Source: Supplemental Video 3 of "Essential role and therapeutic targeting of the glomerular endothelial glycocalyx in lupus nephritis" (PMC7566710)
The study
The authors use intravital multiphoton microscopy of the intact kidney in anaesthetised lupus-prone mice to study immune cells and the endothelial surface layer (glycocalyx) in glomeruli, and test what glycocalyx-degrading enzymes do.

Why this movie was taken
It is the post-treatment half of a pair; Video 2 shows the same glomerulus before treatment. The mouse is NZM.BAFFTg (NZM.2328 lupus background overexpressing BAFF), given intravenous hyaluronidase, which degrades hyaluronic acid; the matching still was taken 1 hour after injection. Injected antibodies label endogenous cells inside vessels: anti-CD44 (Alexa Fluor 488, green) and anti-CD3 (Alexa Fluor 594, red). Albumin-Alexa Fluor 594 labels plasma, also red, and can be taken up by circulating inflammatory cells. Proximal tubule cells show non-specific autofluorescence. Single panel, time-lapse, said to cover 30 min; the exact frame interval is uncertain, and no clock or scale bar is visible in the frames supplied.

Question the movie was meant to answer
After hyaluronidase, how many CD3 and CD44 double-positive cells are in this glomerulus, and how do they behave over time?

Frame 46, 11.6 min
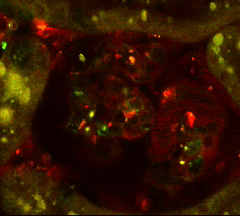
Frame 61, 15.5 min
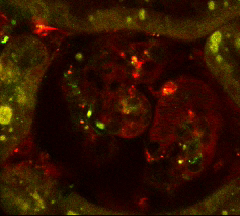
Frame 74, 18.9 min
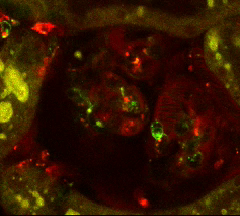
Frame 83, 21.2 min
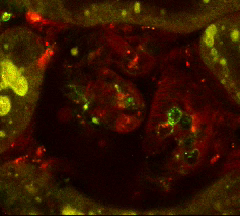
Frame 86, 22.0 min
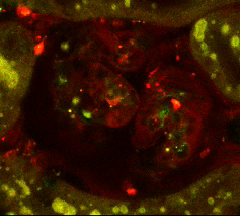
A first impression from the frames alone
A plasma-excluding body without CD44 is followed at the same place by the CD44-bright cell that crawls away. In the frames, a round body that excludes plasma sits at the lower edge of the loop from about 14.2 to 15.5 min with no clear CD44 rim. By 16.6 min CD44-bright material curves round that site. At 17.8 min it partly surrounds a dark interior, and the CD44-rimmed cell then crawls off. Later mid-sections of the crawling cell show a rim, so an equatorial cut alone does not explain the earlier lack of CD44. Inference: either a CD44-bright cell arrived against an unlabelled one, or one arrested cell gained surface CD44 signal within about 2 min, through surface mobilisation, clustering at a rear uropod, or late access of antibody to a shielded surface. The last two would mean that CD44 counts miss freshly arrested cells. The notes treat the two bodies separately.

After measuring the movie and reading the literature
Two neighbouring cells, not one changing cell
In one event in one kidney movie, a small unlabelled body moves away just as a separate red- and CD44-labelled cell appears behind it, so this movie gives no support for a single arrested cell suddenly gaining CD44.

Untested first: there is no z-stack at these times and no leukocyte marker, so the dark body cannot be identified and a link outside the plane cannot be excluded. What follows concerns one event in one movie.

A capillary loop in the lupus glomerulus first holds a small dark body without CD44; minutes later a CD44-bright cell crawls from the same corner. The first reader asked whether two cells met or one arrested cell gained CD44. The pixels favour two.

The dark body is real. In frames 56-64 it excludes plasma (red 15-32, lumen 57-67), and no sector of its rim exceeds green 17 in frames 56-66. Labelled cells are readily detected: mid-sections of the CD44 cell give 47-85 in 6 of 6 frames, and a stalked cell's head in Video 2 gives 64-86 in 4 of 4.

It does not stay put. It moves up the loop while tissue fiducials shift only about 3 px. A red-bright body appears beneath it by frames 59-62, and CD44 builds up there. Both profiles are present in 3 of 3 frames, 64-66, and a strip of CD44-negative plasma separates them in 2 of 3. Plasma refills the vacated strip before CD44 reaches it.

Several measurements are weaker than I would like. The profiles touch in frame 64. Frame 65 has a faint dark disc and different structures in focus. In frame 66 the dark disc is deeper than in all 42 comparison frames, but only narrowly (0.67 against a lowest of 0.69). The CD44 profile is a crescent in these frames, and the dark body is lost from frame 67. The first reader's refuting case, two complete profiles, is therefore nearly but not fully met.

The likely account, about 85%, is an unlabelled body moving off and a CD44-bright cell entering the section behind it; the gradual brightening as focal entry is inference. One stretched cell with CD44 at its rear keeps about 10%. Late antibody access is least likely: the authors report labelling immediately after injection.

Figures 4 and 7 and Supplementary Figure 4 do not show this event, nor do the passages and legends read. The nearest paper opened already reports crawling and brief contacts between cells in glomerular capillaries. What remains is an anecdote about an unidentified body. It gives no evidence that CD44 counts miss freshly arrested cells.

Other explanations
1. One elongated cell, dark body as head and red/CD44 blob as rear uropod: about 10%. FOR: Video 2 frames 52-64 contain one such stalked cell, and the profiles touch in frame 64. AGAINST: that head has peak rim green 64-86 in 4 of 4 frames, while here no rim sector exceeds 17 in 11 frames and the gap is at background in 2 of 3 frames; the blob itself gains a dark interior. The comparison is one cell in another, brighter movie; the within-movie control (47-85, 6 of 6 frames) is the stronger one.
2. One arrested cell gains surface CD44 by mobilisation or late antibody access: about 3%. AGAINST: coexistence in 3 of 3 frames; the dark body never gains a rim; the paper reports labelled cells immediately after antibody injection.
3. Focus change alone, neither body moving: about 2% as a full account. It probably adds to the abrupt rise at frame 65, but the dark centre shifts progressively over frames 58-64 while fiducials barely move.
4. The unlabelled body is a red cell or a vessel-wall profile, not a leukocyte: undecided and compatible with the best explanation.

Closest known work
PMC5821889 (opened, passages), nearest: in mouse glomeruli CD4 T cells arrest or crawl at about 9 µm/min, and each transferred T cell contacts about one MHCII+ leukocyte, mostly for no longer than 4 min. SAME: intravascular cells crawl and meet in glomerular capillaries. DIFFERS: both partners labelled, no lupus model or enzyme. What is left as new is only one anecdote: an unlabelled body of unknown type moving off next to a CD44-bright cell.
PMC10909409 (opened, passages): monocytes and neutrophils are retained and crawl in glomeruli, unchanged by hyaluronidase or CD44 block. SAME: hyaluronidase and glomerular crawling. DIFFERS: cell types; no CD44 label dynamics.
PMC3619129 (not opened; abstract): adhesion receptors gather at T-cell uropods; bears on rival 1.
PMC9128835 (not opened; abstract opening): dosing of injected anti-CD45.2 for two-photon leukocyte labelling; bears on rival 2.

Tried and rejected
Conversion of one cell: not supported, because both profiles coexist in 3 of 3 frames. Drift or spliced frames: small shifts in frames 45-78. Plane sorting by correlation: gave mostly gradual drift, not relied on. Automated search for unlabelled dark discs: 20% of 732 detections in Video 3 and 12% of 1,196 in Video 2 had low-green rims; these are repeat detections, mix wall, red-cell and mesangial profiles and movies of different brightness, so they show only that such profiles are common. Automatic dark-body tracking jumped to other objects after frame 66 and was not used there; automatic centres also differ from the hand-set ones by up to 3 px.

